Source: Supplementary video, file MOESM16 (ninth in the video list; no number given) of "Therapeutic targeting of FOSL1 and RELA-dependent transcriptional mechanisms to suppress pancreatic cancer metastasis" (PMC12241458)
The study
The authors study how an inflammatory signal (TNFα, acting through NF-κB) and a growth factor signal (EGF, acting through MAPK) affect gene expression and cell movement in human pancreatic ductal adenocarcinoma cell lines.

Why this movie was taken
It is the vehicle control, with no added EGF or TNFα, for BxPC3, one of several lines used in a single-cell tracking migration assay. It is a single panel. Cells appear as light objects on a black background; the label or contrast used is not stated. The coloured outlines and trailing lines appear to be overlays from the automated cell tracking software, with colours separating individual cells or tracks rather than reporting a molecule. The paper gives 15 min intervals over 48 h at 10x for AsPC-1 cells; this file has 145 frames, so its exact interval and duration are unsure. No clock or scale bar is visible in the first and last frames.

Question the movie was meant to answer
How do BxPC3 cells behave and move over time under control conditions?

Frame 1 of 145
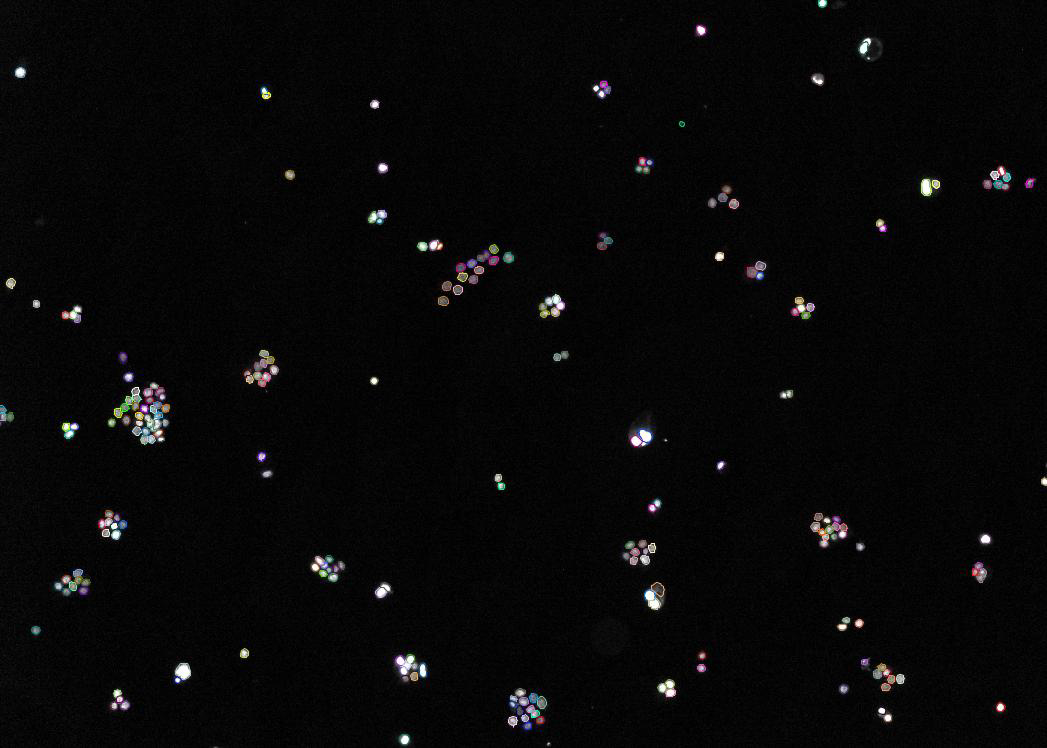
BxPC3 is a human pancreatic ductal adenocarcinoma line that has kept much of its epithelial character. In other work, its cells hold together through E-cadherin junctions and grow as islands. It is also unusual for this cancer in having wild-type KRAS, although a BRAF deletion drives MAPK signalling, so these cells are not necessarily MAPK-quiet without EGF. Movement requires actin-driven protrusion and adhesion turnover, while cell-cell junctions restrain escape. EGF through MAPK and TNFα through NF-κB could shift that balance; this vehicle control measures what the cells do without either being added.

At the start, the cells are sparse and mostly already grouped into pairs, small islands of roughly four to a dozen, one elongated chain and one large island of several dozen, with some singles between. Such grouping could come from earlier division, incomplete dissociation at plating or aggregation; one frame cannot tell. The compact signals sit side by side with dark gaps inside islands, so they are probably nuclei, leaving cell borders and protrusions unseen. A few much brighter signals may be rounded, mitotic or dying cells, or overlapping ones. Abundant open space means crowding should not limit most islands, but no track has yet accumulated, so motility is still unknown.

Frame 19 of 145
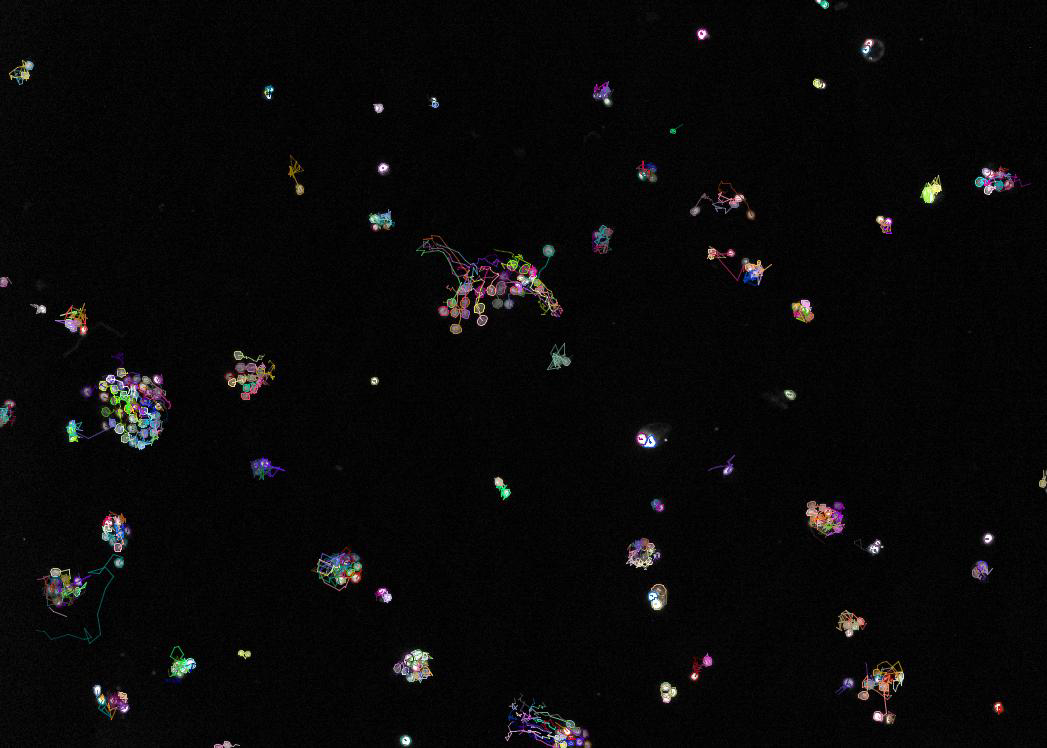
Without added EGF or TNFα, BxPC3 cells are already motile and dividing, and much of the movement draws them together. The small groups at either end of the elongated chain travel inward and merge with it into one broader island; their convergent tracks argue for active migration rather than drift. The island at the bottom edge moves as a unit, its cells leaving roughly parallel tracks, which suggests mechanical coupling, probably through E-cadherin junctions. In most other islands, cells shuffle on folded or looping tracks with little net advance, as if junctions hold them in while they exchange places.

Three isolated singles each split into two equal, smaller nuclei between about frames 11 and 19: one on the upper right, one on the upper left and one near the lower left. These are probably mitoses, so some new pairs arise by division rather than by meeting, and staying still does not mark a cell as dead. Cells differ widely: another single on the lower left makes a long, turning run to an island's edge, while several bright compact singles barely move. One small group loosens instead, so cohesion is not absolute. Basal MAPK activity could support both motility and division, but the movie cannot test that. Some abrupt straight links between neighbours may be tracking swaps.

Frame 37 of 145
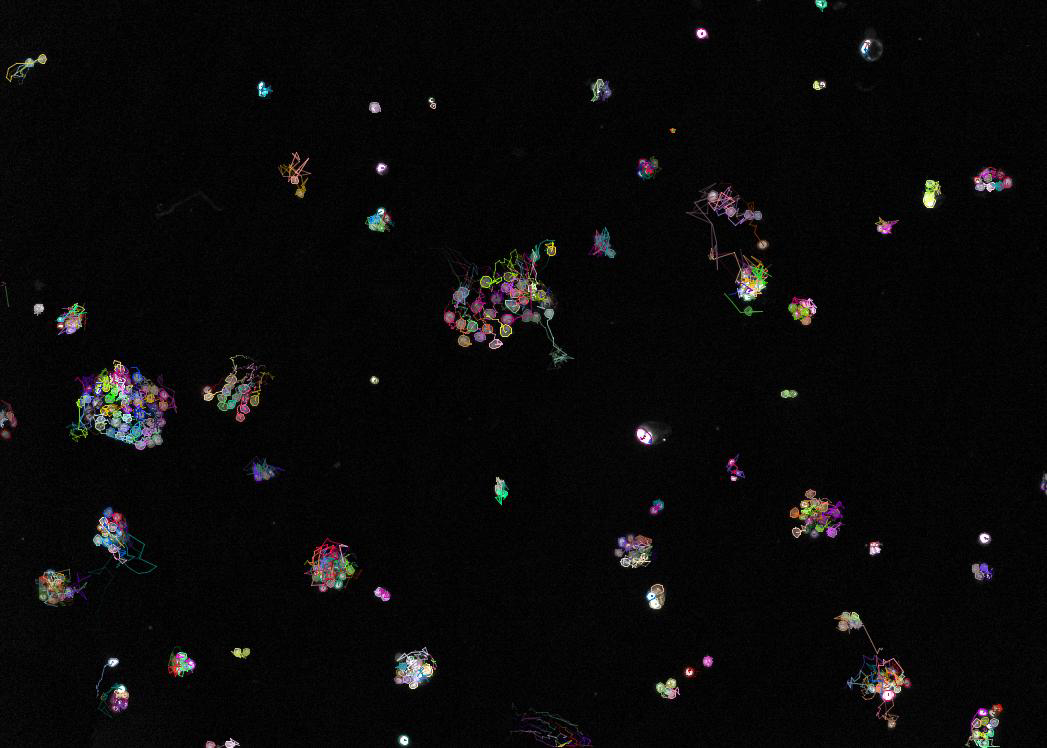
Aggregation continues without added EGF or TNFα, mostly by small groups and singles joining larger islands. The satellite cells beside the large left island are drawn into its margin, the pair just below the central island joins it along a short track, and the two nuclei left by the upper-right single that split earlier reach the compact island beside them. Such joins suggest that contacts, probably made by protrusions unseen here, mature into stabilising junctions. The long-running single first steps away from its island, then loops back and joins it, so early contact was apparently reversible.

Cohesion does not stop migration: the island beside the large one shifts together away from its old tracks, and the bottom-edge island has moved out of view. Yet one small group on the upper right stays loose, and a bright cell near the lower left separates from its neighbours.

Division adds to island growth. A cell at the upper-right margin of the central island condenses and splits near frame 29, and its two nuclei stay beside the island. Crowded nuclei elsewhere prevent a full count. Several isolated bright singles still hardly move, and may be poorly spread, but without a viability marker they cannot be called dying.

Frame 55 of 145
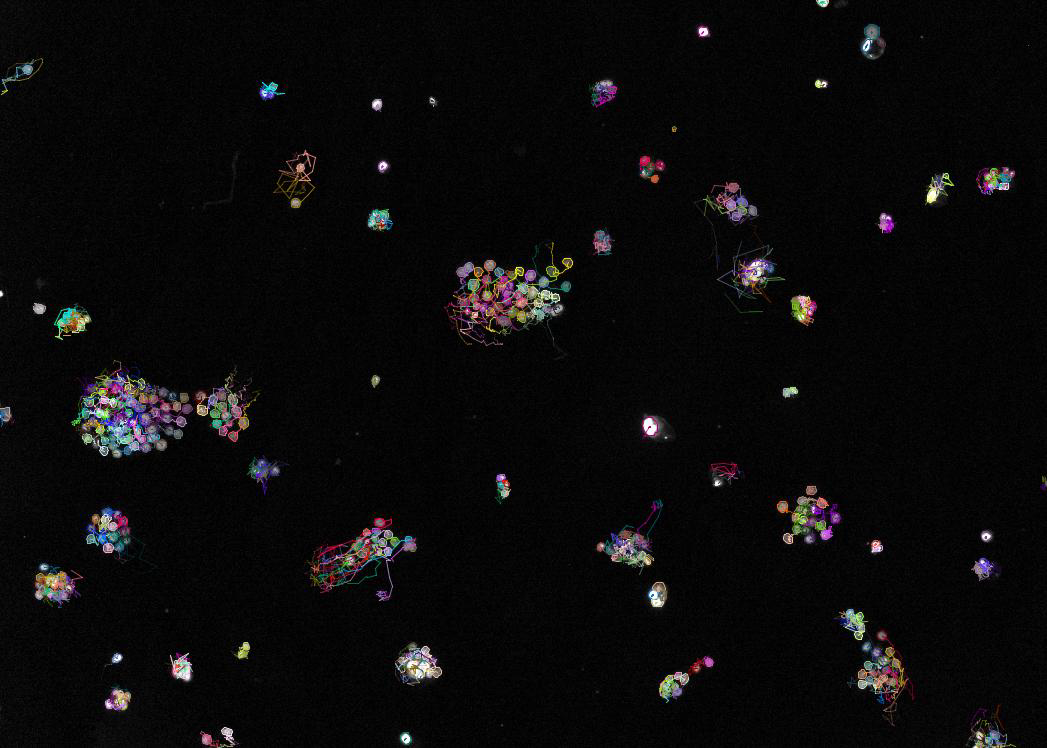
Whole islands can switch abruptly from local shuffling to collective displacement, even without added EGF or TNFα. The compact island right of the lower-left pair of islands stays in place at first, then moves quickly up and to the right as an elongated group, leaving near-parallel tracks, and slows again. Nearby islands stay put, which excludes stage drift. Its small neighbour starts moving just before the jump and ends at the leading edge, so contact may have pulled on the island or aligned its polarity. Sudden release of trailing adhesions under junctional tension could also explain the speed; neither force nor adhesion is visible here.

Aggregation continues more gradually elsewhere. The large left island extends a tapering front of cells toward its neighbour, nearly closing the gap, as if the cells sense or touch each other through unseen protrusions. A small satellite joins the island below and right of centre, and the lower-right island advances toward a small group. The bright singles remain largely immobile.

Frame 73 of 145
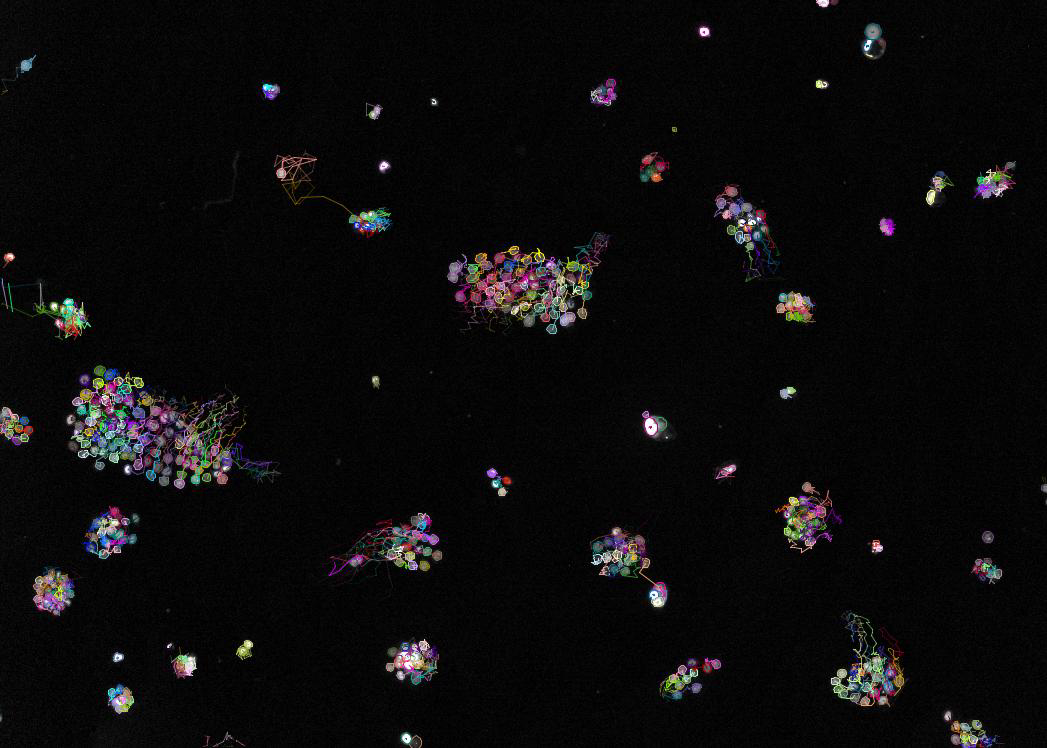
Aggregation now runs in two steps without added EGF or TNFα: islands make contact through a few cells, then the joined group broadens and compacts. The large left island bridges to its neighbour early on. The neighbour's cells then sweep down and inward on near-parallel tracks, while a small satellite below crosses the gap to join them, and the narrow neck fills with cells. The central island likewise captures the small group at its upper right and draws it in, and the lower-right island absorbs the group above it. On the upper right, the compact island travels up to the loose group above it and joins it, leaving parallel tracks behind; here the compact partner does most of the moving.

The broadening and neck filling resemble tissue surface tension, probably from E-cadherin adhesion plus actomyosin contractility, though cells crawling to maximise contact could look similar. Individual movement persists: one of the loose upper-left pair runs quickly to a small island and stays, whereas a bright cell slips back from the rear of the previously displaced island, then starts to return.

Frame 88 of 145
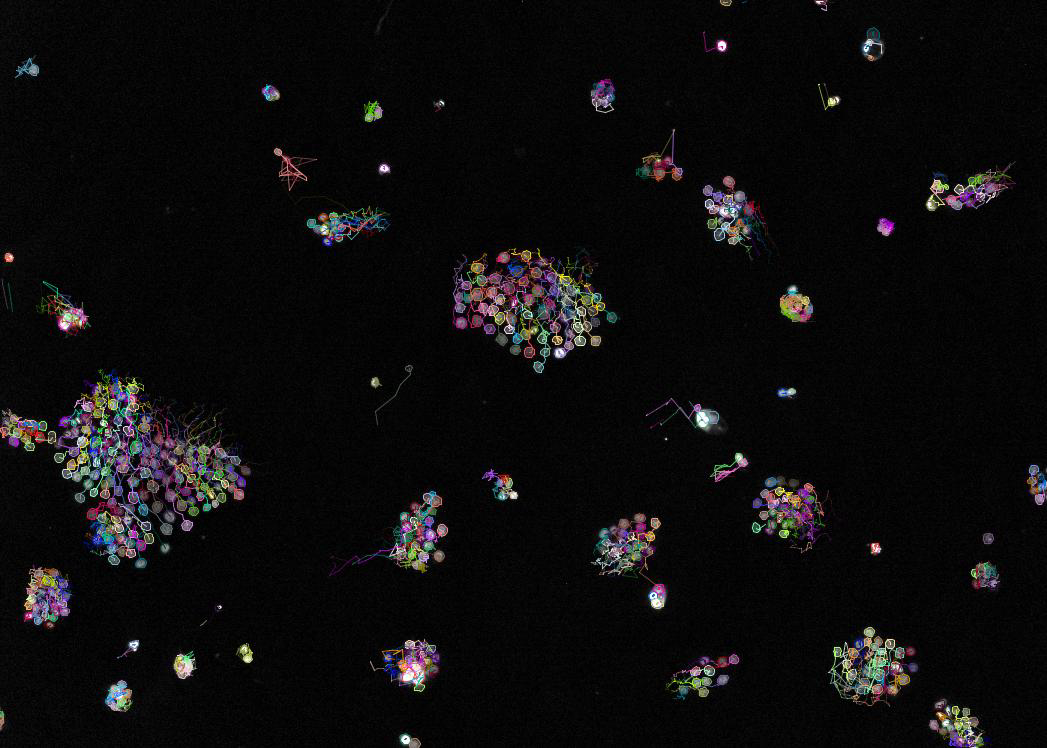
The larger islands now grow outward as well as merge, even without added factors. The central island takes in no visible neighbour, yet its lower cells advance on long downward tracks and its area rises by about a third. Its nuclei increase by roughly a quarter while their spacing rises only slightly, so added cells, probably from division, account for much of the growth, with some flattening or stretching on the substrate. Margin cells probably pull followers through junctions, but no force is visible.

The large left island pushes down onto the cluster below, which holds its place until the advancing cells reach it and fuse with it; the left-edge group sends cells across to touch its flank. At the upper right, one small group migrates into another, while the small upper-left island travels leftward as an elongated unit.

Several bright compact cells instead jump. A pair near the centre shifts just after frame 73, and three singles near the top shift in the same direction in the one step to frame 78, while islands and other singles stay put. That favours passive displacement of poorly attached cells over crawling, perhaps by moving medium, though it does not prove they are dying.

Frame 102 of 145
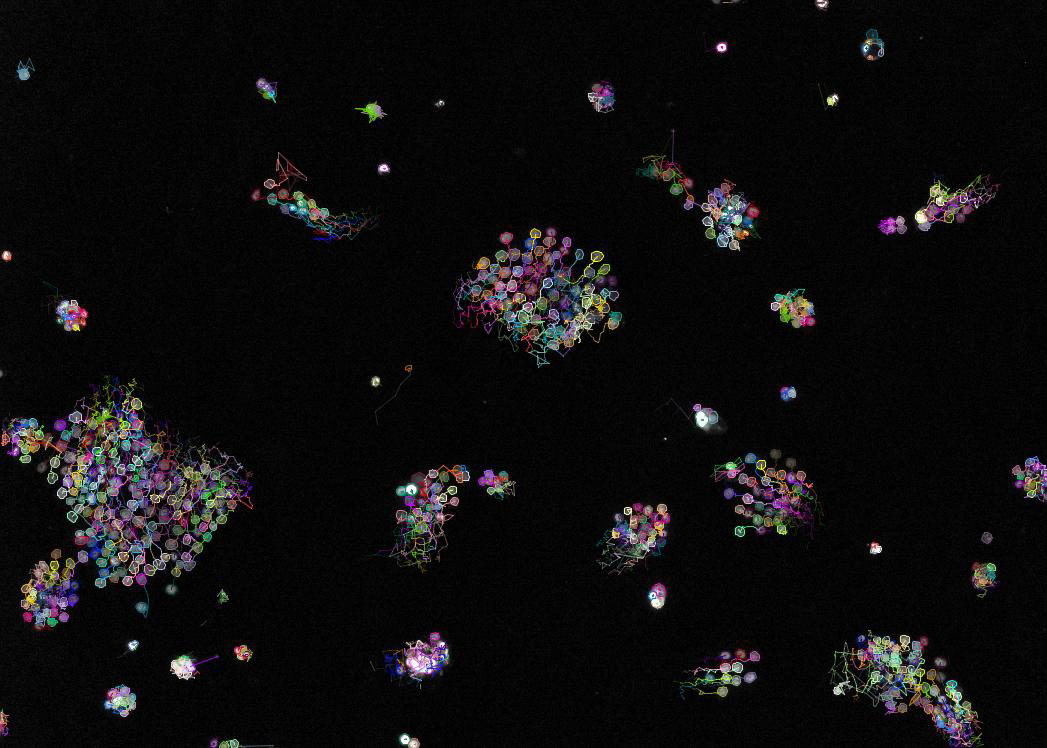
Merging now speeds up as islands stretch arms toward neighbours, still without added factors. The lower-right island and the group below it reach toward each other and fuse into one curved sheet. The travelling upper-left island elongates until its tip reaches the remaining member of the loose pair, the small upper-right group strings cells down to the island beneath it, and another island extends an arm that nearly touches its small neighbour. Unseen protrusions or a secreted attractant could guide these approaches; chance encounters followed by durable adhesion remain possible.

The central island now advances mainly on the other side: its upper cells move out by about two nuclear widths on long tracks, while its lower and left margins hold or give back only slightly. The sheet probably keeps rebalancing traction between its edges, rather than following one fixed leading edge.

The large left island fills the notch between its lobes and advances downward, nearly closing the gap to the remaining island at its lower left. One cell leaves its lower edge and moves away alone, so junctional restraint is strong but not absolute.

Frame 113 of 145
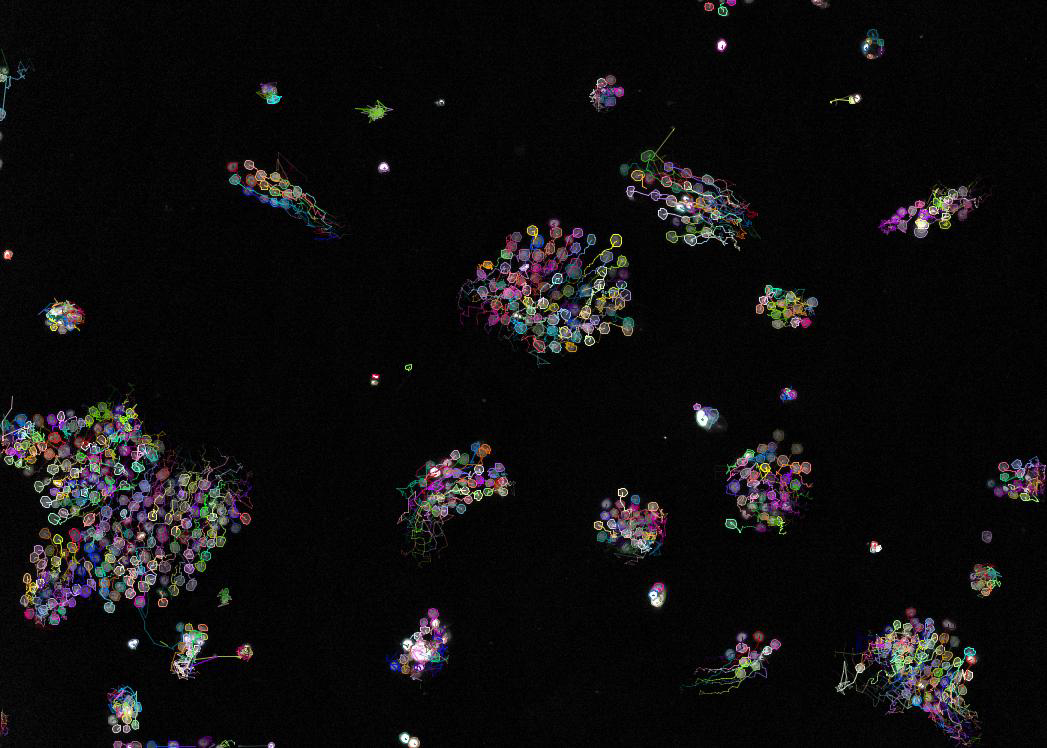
Contact now seems to redirect whole groups, still without added factors. Once the upper-right string joins the island beneath it, the island's cells stream up toward the string on long, near-parallel tracks, fastest late in the interval. The arm-extending island captures its small neighbour, and its rear cells follow into the arm. In the lower-right sheet, the tail cells are instead drawn up into a rounder mass. Junctions probably transmit pull and align polarity in each case, though neither is visible.

The large left island fuses with the island at its lower left and the left-edge group. The cell that left its lower edge travels down to a bright, compact cluster, which soon loosens and sends nuclei upward. Contact may have triggered this spreading, but one case could be coincidence. It does show that bright, compact cells need not be dying; some were probably just rounded or piled up. Most bright singles still stay put, but one that has hardly moved, between the large left and central islands, narrows to a bar and splits into two equal bodies at the end, most likely a mitosis. Stillness is therefore no sign of death either.

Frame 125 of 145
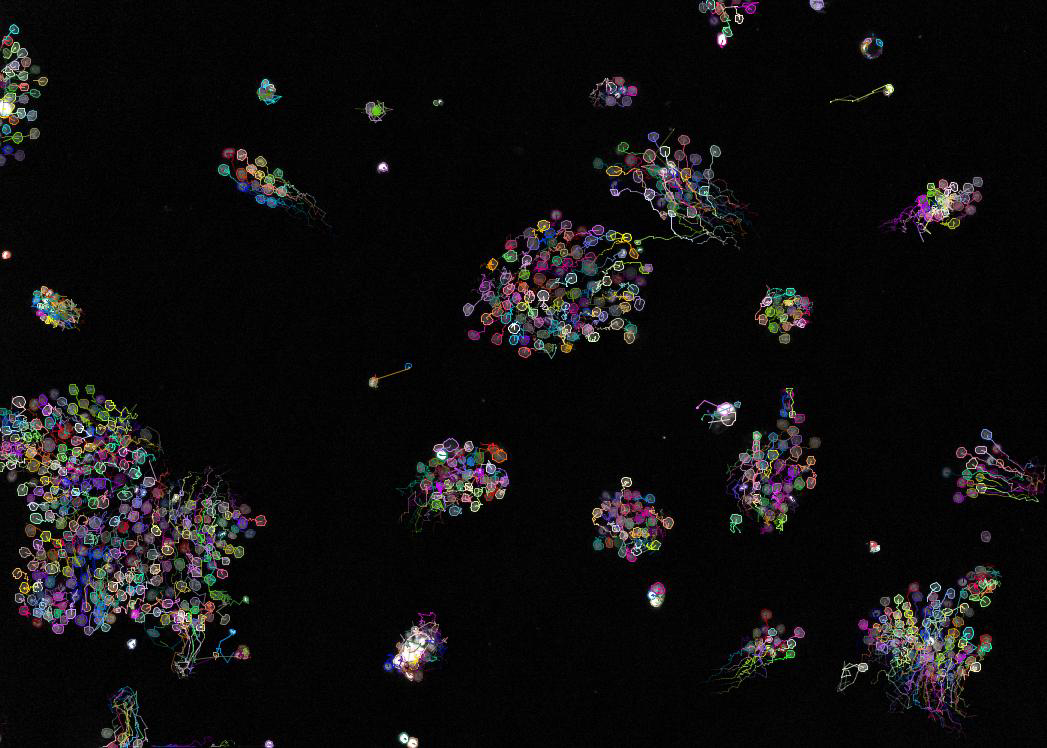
Contact continues to reorganise whole islands without added factors. The bright compact cluster below the large left island keeps unfolding upward: its nuclei leave long, near-parallel tracks and join the island's lower margin. These were therefore living, motile cells, strengthening the view that brightness alone does not mark death. A bright single at the upper right also advances steadily, which suggests crawling.

The lower-right sheet fans upward until it meets the small group at its corner, while its rear keeps pulling in. The group itself barely moves, so the sheet does most of the travelling. Above it the small partner moves instead: a compact satellite uncoils into a narrow column whose cells travel down to the island, while the island's top edge comes up by only about one nuclear width. Either side can thus close a gap. Margin cells probably pull followers through junctions, while contractility withdraws the rear. The curved island beside the large one rounds up.

A cell from the upper-right island makes a long run to the central island's edge, perhaps beginning a bridge. Groups enter at the left and right edges while another leaves at the bottom, so their different directions argue against stage drift.

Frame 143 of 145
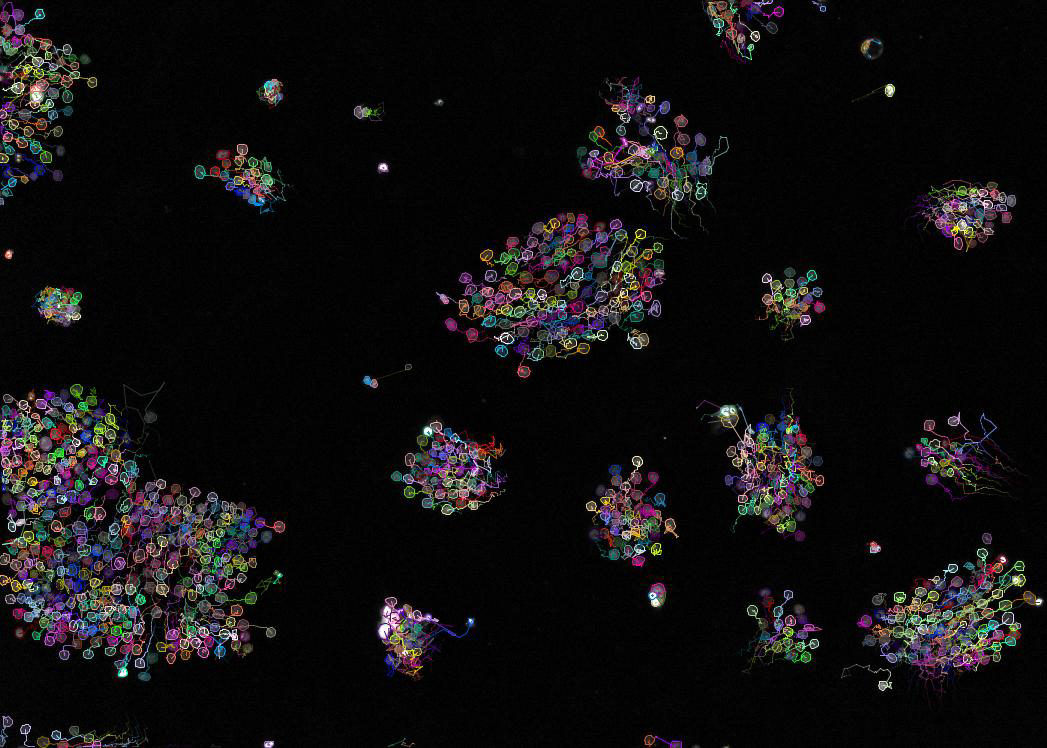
By the end, the unstimulated BxPC3 cells are still migrating mostly as cohesive, reshaping islands. The large left island advances over the bright single and small pair beneath it, so cells that had long stayed apart end within or against its margin. The lower-right sheet takes in its corner group, then stretches in that direction. In the island above it, the satellite's cells finish travelling down their column and blend into the upper margin, which also meets a bright cluster on its other flank. Gaps thus close by advance of the large sheet in one place and of the small partner in another, probably with junctions holding whatever contact is made.

A large island keeps advancing in from the left edge on parallel tracks, becoming one of the biggest in view. The bridge I suggested to the central island does not develop: the upper-right island moves away and joins the small group above it, while the central island spreads sideways. Some cells slip free, including one from the bright lower cluster. The upper-right bright single has stalled, so its crawling was temporary. Basal signalling evidently suffices for motility and coalescence; which pathway supplies it remains untested here.

